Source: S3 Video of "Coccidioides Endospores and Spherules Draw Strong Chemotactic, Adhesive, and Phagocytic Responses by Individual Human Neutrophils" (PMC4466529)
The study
The authors use micropipettes to set up one-on-one encounters between single, initially quiescent human neutrophils and particles of the fungus Coccidioides posadasii (small endospores or larger spherules), and examine chemotaxis, adhesion and phagocytosis separately.

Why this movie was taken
It is an example of one neutrophil paired with one immature spherule. The buffer contains 10% heat-treated autologous serum (about 52–56 °C, 45 min). The spherule was inactivated with thimerosal. In this type of experiment the cell and the target are held by gentle suction at the tips of opposing glass pipettes; the target is placed near the cell, then brought into contact and released from its pipette. Single panel, transmitted light, no fluorescent marker, 63× objective, room temperature. Sped up about 90 times; the whole experiment took about 48 min; no clock is printed. Scale bar 10 µm. Neither the neutrophil nor the spherule is individually labelled in the frames, so which object the first frame shows is unsure.

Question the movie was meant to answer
How, if at all, does a neutrophil respond to an immature spherule, at a distance and in contact, in heat-treated serum?

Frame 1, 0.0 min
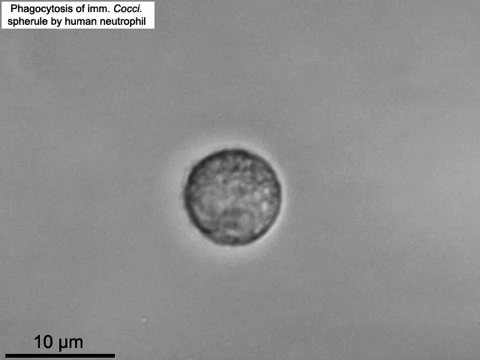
The system is a two-body encounter between one human neutrophil and one immature *Coccidioides* spherule, the walled tissue form of the fungus. Neutrophils normally detect microbes at a distance through receptors for chemoattractants, notably the complement fragment C5a, and push actin-driven protrusions toward the source. On contact, receptors for antibody and complement fragments, or for wall sugars, can drive adhesion and then engulfment. On zymosan, another fungal target, serum heated to 52 °C or more deposits no detectable C3b but still deposits IgG, and chemotaxis is lost while uptake after contact persists (PMC3551912). The assay therefore asks whether the cell still senses the spherule from afar, and whether touch alone is enough for uptake. Because thimerosal has inactivated the spherule, any active movement should come from the neutrophil.

For now only one body is present, and it is probably the neutrophil: it is about 9 µm across, as expected for a resting cell in suspension, and its interior is finely granular with smoother patches that could be nuclear lobes. An immature spherule of similar size cannot be excluded. If it is the neutrophil, its round, smooth outline without pseudopods or a polarised front indicates a quiescent cortex under even tension. No partner is in view, even in the close-up, so this is a baseline before any encounter, and chemotaxis and phagocytosis remain untested.

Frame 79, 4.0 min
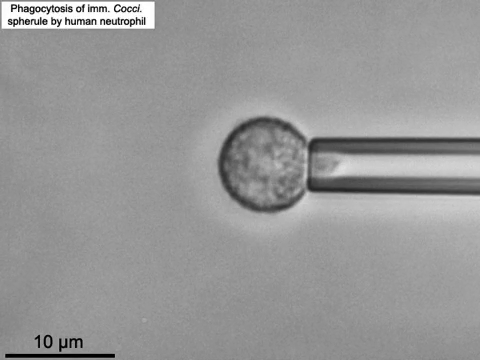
The neutrophil is now captured and held by gentle suction, and its softness settles its identity. It seats on the pipette mouth at about 0.8 min and for more than a minute only a shallow cap bulges into the lumen; between 2.3 and 2.6 min this becomes a tapered tongue nearly 3 µm long, which then changes little. A focus shift at the same moment may make the lengthening look more sudden than it was. A walled spherule should not deform like this; a resting neutrophil behaves roughly like a viscous drop held round by cortical tension.

The tongue is probably mostly aspiration. However, it is longer than the lumen radius, a point beyond which a passive drop under steady suction would normally keep flowing in. Its halt therefore suggests that pressure was adjusted or the cortex resisted; a small active protrusion triggered by handling is also possible.

The free surface carries a tiny point facing the pipette at 0.5–0.6 min, before they touch, and looks slightly rough until about 2.3 min. These are perhaps membrane folds, some drawn out by suction, or partly a focus effect; the surface is smooth and round again by 2.6 min. No spherule is in view, so the cell remains essentially quiescent and chemotaxis is still untested.

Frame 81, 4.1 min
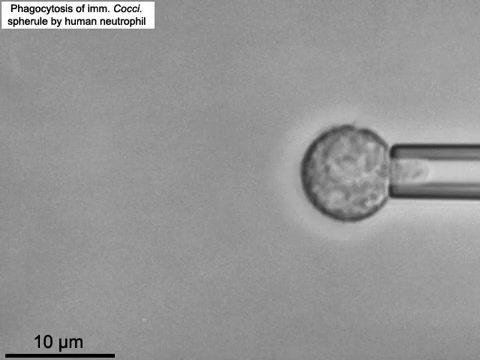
The neutrophil remains quiescent; what changes over these few seconds is mostly handling. Cell and pipette shift together by about 7–8 µm, so this is repositioning or an edit in the movie, not migration. The cell body stays near 9 µm across and extends no pseudopod.

The aspirated tongue is now about 3.4 µm long, slightly longer than before, with a blunt, rounded tip and visible grains inside. Actin-rich pseudopods typically exclude granules, so this grainy content favours cytoplasm drawn in by suction and weakens the earlier suggestion of an active protrusion; the earlier taper may have been partly a focus effect.

Sharper focus also reveals coarser interior patches, possibly nuclear lobes among granules, and a small notch in the free surface. The notch is probably a fold in the neutrophil's excess, wrinkled membrane, although a minor local ruffle is possible. With no spherule in view, neither feature can be read as a response to the fungus.

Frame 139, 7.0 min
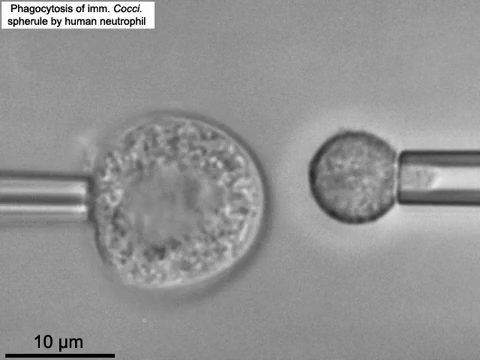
The neutrophil now has its partner, and so far it shows no visible chemotactic response. The immature spherule, about 16 µm across, is brought in by pipette; the gap narrows from about 7 µm at 4.6 min to 4 µm by 5.0 min, then stays close to that for two minutes. The neutrophil remains round, with no pseudopod or thickened front facing the fungus, and its aspirated tongue shows no sustained change; its darker look at 7.0 min follows a focus shift.

In fresh serum, neutrophils often protrude toward nearby fungi along a C5a gradient. Heat treatment probably keeps any such gradient below threshold here, although a slower response remains possible.

The spherule's coarse granular rim and smoother centre fit peripheral cytoplasm around a central vacuole, with no formed endospores, and its stiff wall resists suction. It has roughly six times the neutrophil's volume, so complete engulfment would demand an extreme surface expansion. Contact has not yet been tested.

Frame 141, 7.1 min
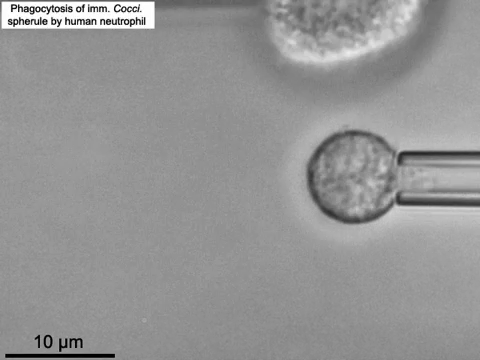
The neutrophil still shows no directed response; what moved is its partner. Within a few seconds, the spherule has been carried by its pipette from in front of the neutrophil to beside its flank, about 6 µm away, and it now lies somewhat out of the focal plane. In this kind of assay, shifting the target tests directionality: a chemotaxing neutrophil would be expected to build a new actin-rich pseudopod on the side now facing the source. Here the cell outline stays round and the interior evenly granular, with no clear, granule-free front on either side.

A few tiny irregularities sit on the flank facing the spherule, but they were there before the move, so they are probably membrane folds rather than a response. The aspirated tongue remains, its tip harder to define in the changed focus.

A few seconds is too short to rule out sensing at this new site, since pseudopods usually take tens of seconds to form. Contact remains untested.

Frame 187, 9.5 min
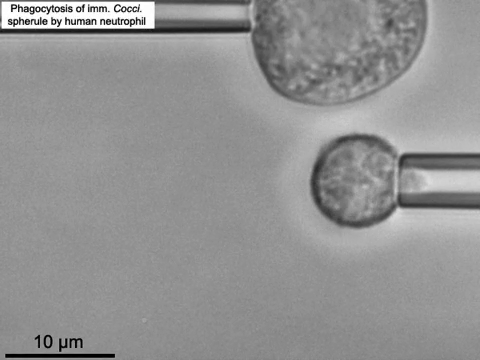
The neutrophil stays quiescent even though the spherule is brought back into focus only about 2–3 µm from its flank and kept there for roughly two minutes. The cell remains round and about 9 µm across, with no granule-free pseudopod on the near side. The slight widening of the gap follows small shifts of the held objects, not a retreat by the cell.

A C5a-sized molecule should diffuse across this gap in well under a second, and pseudopods usually form within tens of seconds, so distance and time are now poor explanations. More likely, heat-treated serum generates too little C5a, and the inactivated spherule releases too little attractant of its own. The cell's competence to respond is not yet shown.

The near flank looks slightly fuzzy by 9.5 min, which could be minor ruffling, but focus or membrane folds explain it as well. The aspirated tongue is blunter and perhaps slightly shorter, probably from a small change in suction or focus. Contact is still untested.

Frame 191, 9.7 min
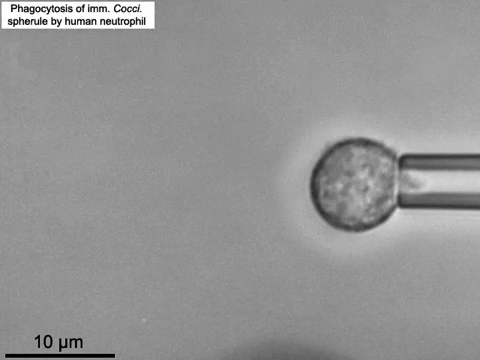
The neutrophil remains quiescent while its partner is taken away, probably to test the opposite flank. The spherule first blurs beside the cell as its pipette moves out of the focal plane and then disappears; the out-of-focus shadow now appearing beyond the far flank is probably the spherule arriving there.

The neutrophil briefly swings about half a micrometre away from the spherule's old site while its own pipette stays still, then partly returns. This is most likely passive drag from fluid stirred by the large moving particle, since a cell pulling itself would need a protrusion, and none is visible.

A smoother patch has appeared inside the flank the spherule just left. It could be a nuclear lobe turned into view by that small rotation; an early granule-poor actin zone is possible but shows no outward bulge. The tiny tufts on the outline resemble the earlier membrane folds. Contact is still untested.

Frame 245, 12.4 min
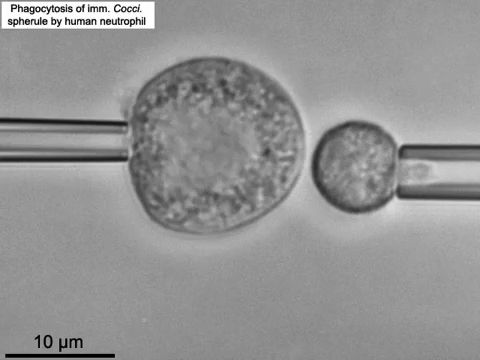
The neutrophil still shows no chemotactic response, now with the spherule tested on a third side. The shadow did prove to be the spherule arriving: it sits about 3 µm from the opposite flank for roughly two minutes, yet the cell stays round and granular to its edge, with no pseudopod on the near side. This strengthens the case that little effective attractant reaches the cell in heat-treated serum, although its ability to respond remains unproven.

The smoother patch inside the other flank comes and goes: it is faint at 10.7 min and clear again, a little nearer the free front, at about 12.1 min. It never bulges outward, which favours a nuclear lobe turning or passing through focus over an actin-rich zone.

The aspirated tongue lengthens from about 2 to 3.5 µm and broadens. Its grainy content and blunt tip fit cytoplasm drawn in by suction, probably slightly stronger, rather than a protrusion away from the fungus.

By 12.4 min the spherule has been brought round to the cell's free front, less than 1 µm away, probably in preparation for contact. A narrow gap still appears to separate them, so adhesion and phagocytosis remain untested.

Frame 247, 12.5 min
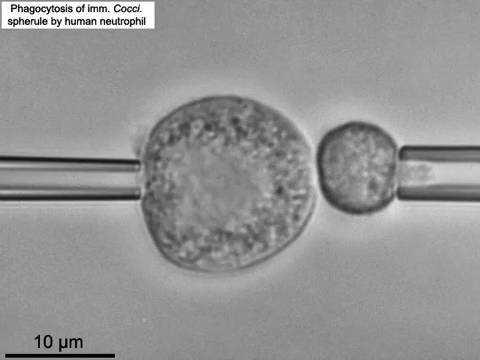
The neutrophil is now being pressed by the spherule, the first likely contact of the experiment, and its deformation looks passive. Within a few seconds the fungus is moved about 3.5 µm sideways to line up with the cell and about 1 µm toward it. The neutrophil's facing side flattens and its body shortens by roughly half a micrometre along the pushing direction, while the spherule barely changes shape. This fits a soft, liquid-like cell squeezed between a stiff fungal wall and its own pipette. The thin bright line still between them is probably an optical edge effect, although a submicrometre film of fluid is possible.

Touch can now bring receptors against wall-bound ligands, such as antibody spared by the mild heating, or wall sugars. Neither a phagocytic cup nor a granule-free rim is visible yet, as expected so soon. Because the spherule is still held, being pushed together does not show adhesion; that requires the pair to stay joined after release.

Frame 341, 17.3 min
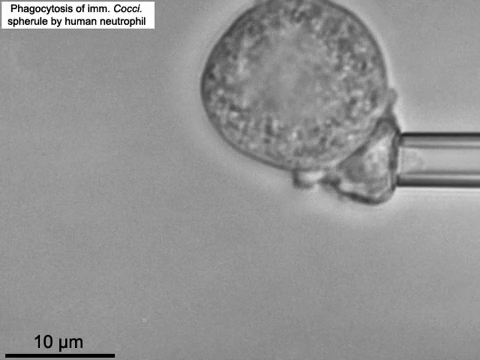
The neutrophil has recognised the spherule by touch, adhered to it and begun phagocytosis. Under pressing contact it stays smoothly rounded, with only its facing side flattened, until about 14.0 min, a delay of roughly 1.5 min. Between 14.0 and 14.4 min, with the spherule still held, the granular front is pushed back by about 0.8 µm and a pale, granule-poor pedestal appears in the widening space. By 14.5 min the pedestal is broad; the spherule is let go by about 14.6 min and stays joined by it, about 2 µm long and 5 µm wide. Because both partners were held, the cell's own recoil shows outward pushing, probably by actin polymerisation. The spherule then rests about 1 µm farther out, although the withdrawing pipette may have helped.

Neutrophils also push zymosan outward but draw antibody-coated beads straight in (PMC3029235). That does not exclude antibody here, since zymosan is pushed out even in 52 °C-heated serum, where IgG is the main opsonin (PMC3551912); the receptor remains a guess.

The spherule swings several micrometres yet stays bound, demonstrating adhesion. The granular body is drawn up against it by 16.5 min, probably by cortical tension. At 17.3 min the wedge-shaped cell spans about 12 µm, roughly a quarter of the visible outline, and its aspirated tongue is shorter.

The cell was therefore competent for contact responses. Engulfment is still partial.

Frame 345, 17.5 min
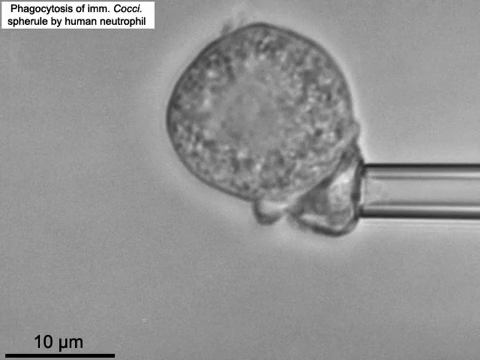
The neutrophil keeps its phagocytic grip on the spherule, and engulfment advances little, if at all, over these few seconds. Pipette, cell and spherule travel together by about 4 µm while their relative positions barely change. This is handling rather than migration, and it again shows that the adhesion bears load.

The lower cup margin ends in a smooth, granule-poor knob that looks slightly rounder and fuller. Actin assembly could be extending the margin there, although a bleb-like bulge or a focus change is also possible. The opposite margin stays put. A pale band near it, crossing the spherule's edge, may be cup membrane wrapping the fungus outside the focal plane, so the outline may understate coverage.

The faint aspirated tongue appears to shorten slightly, to nearly 2 µm, continuing its earlier trend and consistent with cortical tension drawing cytoplasm out of the pipette. Small tufts at the spherule's far pole are back in view. Similar tufts edged the spherule beside its own pipette before the neutrophil ever touched it, so they belong to the spherule, probably as loose wall material, and are not neutrophil membrane.

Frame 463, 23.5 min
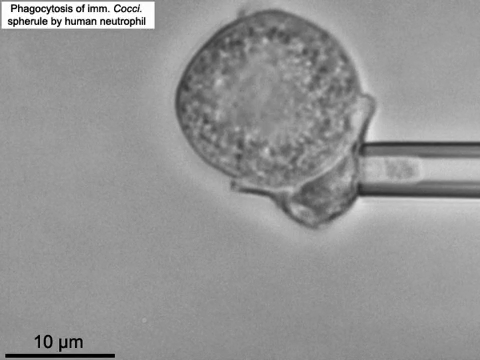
The neutrophil is extending its phagocytic cup around the spherule, one side after the other. The smooth lower knob swells into a clear, rounded lobe by 19.5 min, then becomes a thin sheet along the fungal wall by 20.5 min. This supports an advancing margin, although bleb-like swelling could have preceded actin-driven spreading. The opposite margin enlarges mainly from 21.6 min, rounds up at 22.5 min and flattens along the spherule by 23.5 min. The cup now covers roughly 30% of the visible outline, up from about a quarter, though the lower tip is not tightly applied to the wall.

The aspirated tongue has reversed its shortening, growing from about 2 to 6 µm. A clear tip at 18.5 min precedes granule-filled cytoplasm, so pressure-driven flow is likely, from stronger suction, cortical contraction or both. The spherule has meanwhile moved about 1 µm closer to the pipette mouth, and the body between them is thinner. Because suction could contribute, this is not clear evidence of active inward pulling.

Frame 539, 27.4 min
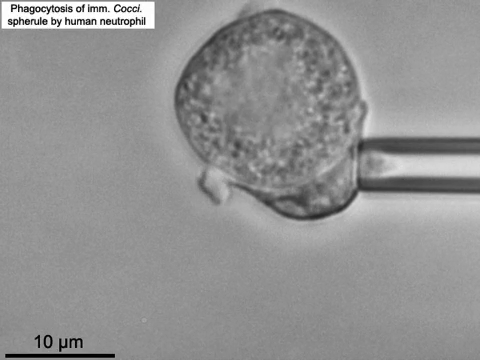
The neutrophil keeps spreading around the spherule, but now unevenly. Its leading margin on the side away from the pipette advances roughly 2–3 µm along the fungal wall, while the opposite margin thins against the wall and draws back slightly, mostly by 24.8 min. The cup spans just over a third of the visible outline. From about 26.1 min the advancing tip lifts into a clear, granule-free flap, folded outward by 27.4 min. This is probably an actin-rich ruffle that has lost, or never formed, firm receptor contact; a bleb-like fold is possible.

The granular cell body becomes smoother and flatter against the spherule. The aspirated tongue holds near 6 µm until 25.5 min, then shortens at an increasing pace to about 3.5 µm, tapering away from the lumen walls. Rising cortical tension, known to accompany phagocytosis once membrane slack is used up, could be drawing cytoplasm and membrane back toward the cup, but reduced suction would look similar. The spherule remains far from enclosed.

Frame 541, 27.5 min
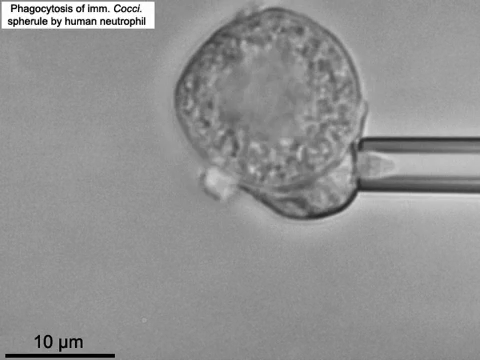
The neutrophil holds its partial grip on the spherule, with no clear advance in these few seconds. Cell, fungus and pipette keep their positions while the whole scene shifts focus, so most differences are a new optical slice through the same arrangement.

That slice does clarify structure. The margin beside the pipette remains a thin, granule-free sheet lying against the fungal wall for nearly 4 µm, so its earlier slight withdrawal was not a release. The far flap now looks like a compact, clear lobe about 2–3 µm across rather than a folded sheet; it probably has real depth, and both ruffle and bleb remain possible. The cell–spherule boundary is smooth and continuous, as expected for close apposition.

The aspirated tongue stays near 3.4 µm, its tapered, rounded tip now sharper, so its shortening cannot be said to have continued. The spherule's granular rim and smooth centre also stand out better, supporting a central vacuole without formed endospores.

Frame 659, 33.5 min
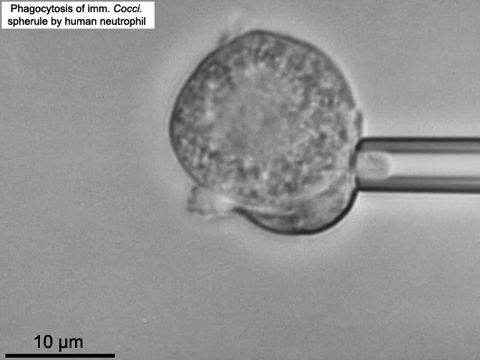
The neutrophil's cup gains little along the wall now, but its margins stay active. They protrude and withdraw largely out of step instead of closing around the spherule. The far lobe shrinks by 28.5 min and is gone by 29.5 min; a small projection returns there around 31.5 min and grows into a clear, frayed flap by 33.5 min. Beside the pipette, the margin lifts into a point at 28.5 min, settles, rounds into a lobe at 30.5–31.5 min, then flattens again. Frayed, sheet-like shapes suggest actin-driven ruffling, while the smooth lobes could be blebs. Either would form if the edge cannot keep gaining receptor contact, or if cortical tension opposes further spreading. Counting the flap, the cup spans about two-fifths of the outline, barely more than at 27.5 min.

The spherule and cell body shift together by about 1.5–2 µm across the pipette mouth, so the adhesion holds. The spherule also sinks about half a micrometre toward the cell's outer edge as the body between them thins, a slow inward movement that cortical tension could drive. The tongue stays near 3 µm but changes from tapered to broad and blunt, indicating that its earlier shortening has stopped. Suction or cell tension could explain this.

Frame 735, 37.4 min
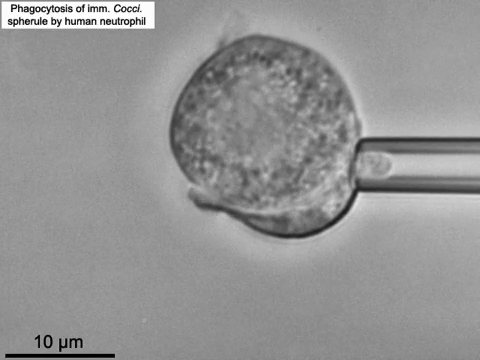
The neutrophil converts its loose far flap into a thin sheet lying mostly along the fungal wall, so the cup is reorganising more than gaining ground. The clear, frayed flap rounds into a compact lobe by 34.8 min, shrinks through 36.1 min, then becomes a narrow tongue continuous with the cell body, its tip still slightly lifted. Its end sits about where the flap ended, so visible coverage remains about two-fifths. Actin-driven spreading with new receptor contacts could flatten the margin, but rising cortical tension pulling slack membrane taut would look similar.

The margin beside the pipette stays thin and close to the wall. The spherule settles roughly another half a micrometre toward the cell body, continuing its slow inward movement; cortical tension or suction could explain it. The aspirated tongue stays near 3 µm, so nothing here indicates a large change in the force balance. The cell–spherule boundary near the pipette looks broader and paler, perhaps from cup membrane wrapping out of plane or from focus.

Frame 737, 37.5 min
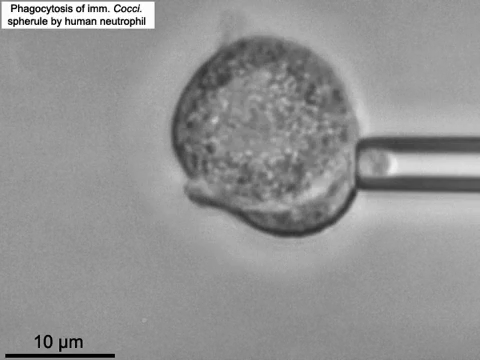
The neutrophil holds its partial grip, and no advance can be established over these few seconds. Cell, spherule and pipette keep their positions while the focal plane shifts, so the changes are mainly a new optical slice through the same cup.

In this slice, the pale, granule-poor band between the granular cell body and the spherule is still there, and is clearer toward the pipette. Its persistence across focal levels makes a pure focus artefact less likely. It could be actin-rich cup cortex or a thin sheet of neutrophil wrapping the spherule out of plane, though refraction at the curved fungal wall could still contribute.

The far margin still ends in a slightly lifted, clear tip, which looks blunter and perhaps a fraction longer here, so it is not fully sealed to the wall. The aspirated tongue stays near 3 µm. Coverage remains about two-fifths of the visible outline, far from enclosure.

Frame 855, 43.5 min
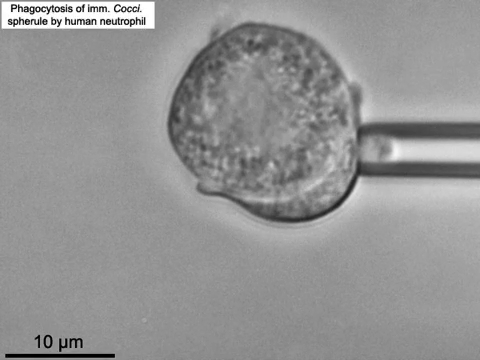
The neutrophil shifts its phagocytic effort from one cup edge to the other, so it is still active but gains little net ground. The far margin presses against the fungal wall by 39.5 min, tapers to a thin point, then ends in a small lifted knob about 1–1.5 µm short of its earlier reach. Meanwhile the margin beside the pipette swells into a clear, granule-free lobe from 40.5 min, largest at 41.5–42.5 min. By 43.5 min it is a low sheet with a small knob at its tip, reaching nearly 4 µm beyond the pipette rim, roughly 1.5–2 µm farther than at 38.5 min.

Swelling followed by flattening fits an actin-driven protrusion or a bleb that then gains wall contact, although partial retraction is possible. The two edges may compete for limited membrane slack or actin, but that is a guess. The aspirated tongue stays near 3.3 µm, the cell body keeps its thickness and the spherule's slow inward movement has stopped, so the overall force balance seems steady. Coverage is a little over two-fifths of the outline.

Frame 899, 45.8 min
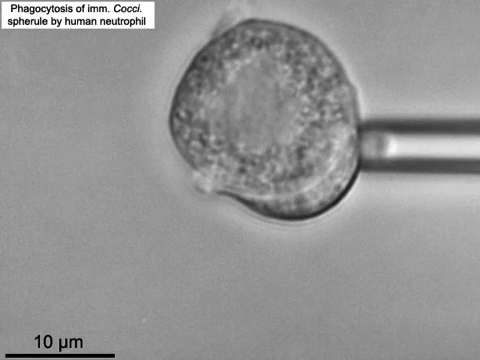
The neutrophil flattens its remaining loose cup edges but gains little ground, so the stall persists. The margin beside the pipette loses its knob steadily until about 44.6 min, leaving a thin sheet against the fungal wall. A slight step still marks its end more than 3 µm beyond the rim, which favours flattening over full retraction. New receptor contacts could draw the sheet down, or tension could pull its slack membrane taut.

The far margin's knob thins to a point by 44.3 min. The distinct edge now ends about 2 µm shorter, but a pale, fuzzy, granule-free patch sits where the tip had been. It could be a thin ruffle or bleb curling around the spherule out of plane, though a focus shift contributes, so withdrawal is uncertain.

The aspirated tongue stays near 3 µm, perhaps slightly shorter, and the cell body keeps its thickness, so no large force change is evident. The spherule stays firmly attached, and only about two-fifths of its outline is covered, counting the pale patch.

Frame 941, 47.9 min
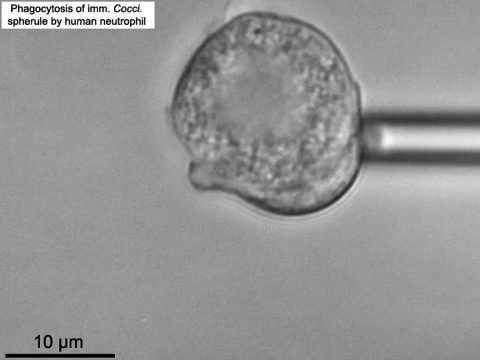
The neutrophil is still pushing at its far cup edge as the recording nears its end, but the spherule remains only partly engulfed. The pale patch there was a real, clear protrusion: it shows as a compact bright knob when focus shifts at 45.9–46.3 min, looks thin and frayed at 46.5–46.8 min, then from 47.2 min becomes a blunt, granule-poor lobe 2–3 µm long with a notched tip. The changing focal plane sharpens it, but its growth from 47.2 to 47.9 min is probably real, so the withdrawal suggested earlier is unlikely. The angular tip favours an actin-rich ruffle over a bleb. It points partly away from the fungal wall, as if lacking firm receptor contact.

The margin beside the pipette stays flat, its end about 3 µm beyond the rim. The aspirated tongue shortens gradually from nearly 3 to about 2 µm, consistent with rising cortical tension or weaker suction.

Coverage, counting the lobe, is a little over two-fifths of the outline. Overall, touch triggered firm adhesion and sustained but incomplete phagocytosis, without visible chemotaxis. The spherule's size, and perhaps limited membrane reserve or receptor contact, probably explain why it is not closed.

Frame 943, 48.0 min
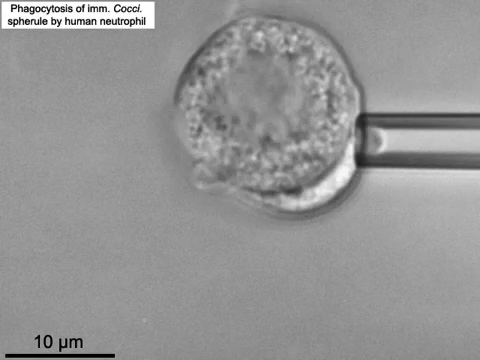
The neutrophil ends the recording still firmly attached, with the spherule only partly engulfed. No advance can be established in these last seconds, because a focus shift accounts for most of the difference, including the sudden bright, smooth look of the cell body.

That optical slice does separate the partners well. The spherule keeps its full, rounded outline of about 16 µm, while the neutrophil is moulded against it as a crescent only about 2–3 µm thick, thinning toward both margins. If the cup is symmetric, covering about two-fifths of the outline means roughly 35% of the surface. Lining that patch on both faces would need more than twice the membrane area of the resting 9 µm sphere, whereas neutrophil cortical tension is modelled, in line with measurements, as climbing steeply beyond an increase of about a quarter (PMC9455874). Both the cell's volume and its surface reserve are therefore probably already heavily used.

Because focus alone can make neutrophil cytoplasm look pale and granule-free, the earlier pale band near the pipette is weaker evidence for actin-rich cortex. The far lobe is now blurred but still in place, so retraction is not shown. The aspirated tongue stays short, near 2–2.5 µm, with a rounded tip.

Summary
A resting neutrophil stays round under cortical tension until its receptors detect a chemoattractant or a wall-bound ligand; actin then drives protrusion, spreading and contraction. Here the round, quiescent cell (0 min) was captured on a pipette (0.8 min), then presented with a spherule about 16 µm across at several positions, 2–7 µm away (4.6–12.4 min). It formed no directed pseudopod. The spherule was pressed against it at about 12.5 min. About 1.5 min later, while the spherule was still held, a granule-poor, probably actin-rich pedestal forced the two apart (14.0–14.5 min); the spherule was released at about 14.6 min and stayed attached. By 16.5 min the cell body had been drawn up against the fungus, probably by cortical tension. The cup spread from about a quarter of the visible outline (17.3 min) to just over a third (27.4 min), then crept to about two-fifths by the end. The spherule moved about 2 µm inward as the body thinned, until roughly 37 min. The margins kept extending, lifting and flattening. At 48.0 min the neutrophil was a thin crescent, firmly attached, with engulfment incomplete.

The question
Partly answered. At a distance this neutrophil showed no visible chemotactic response, even with the spherule 2–3 µm away for minutes (7.0, 9.5, 12.4 min). After contact it adhered firmly and began phagocytosis (14.0–17.5 min), so it was competent for a contact response; its chemotactic competence was not tested. Adhesion is clear because the pair stayed joined after release. Engulfment was still partial at 48.0 min; in a companion movie two neutrophils also each covered only part of another immature spherule. The movie cannot show whether serum heating caused the distant silence: that needs fresh serum, a C5a control and more cells. Serum heated to 52 °C or more does abolish neutrophil chemotaxis toward zymosan while sparing uptake on contact (PMC3551912). Nor does this movie identify the receptor.

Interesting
1. The first pedestal pushed against the held spherule, driving the cell's own front back by about 0.8 µm (14.0–14.4 min). Neutrophils likewise push zymosan and *Coccidioides* endospores outward but not IgG- or C3b-coated beads (PMC9822988). This suggests something about the fungal wall, but zymosan is pushed even when IgG is its main opsonin (PMC3551912), so antibody may still take part. Sure of the push, unsure of the receptor. Test: block Dectin-1, CR3 or Fcγ receptors, or deplete IgG, while imaging labelled actin.

2. The cup margins stayed active for about 20 minutes while coverage barely grew, often out of step. Membrane reserve, tension or patchy ligand could limit them. Sure of the near-stall in this view, unsure of the cause. Test: offer spherules of graded size, measure tension by controlled aspiration, and image membrane in 3D.

3. Faint tufts persist at the spherule's far pole (17.5, 37.4, 48.0 min). They were already beside the spherule's own pipette before contact, so they are not neutrophil membrane. *Coccidioides* spherules shed membranous outer-wall material (PMC8155295), which might divert receptors or antibody. Debris or handling damage is equally possible, so confidence is low. Test: stain the outer-wall antigen SOWgp and compare cup advance on intact and stripped walls.

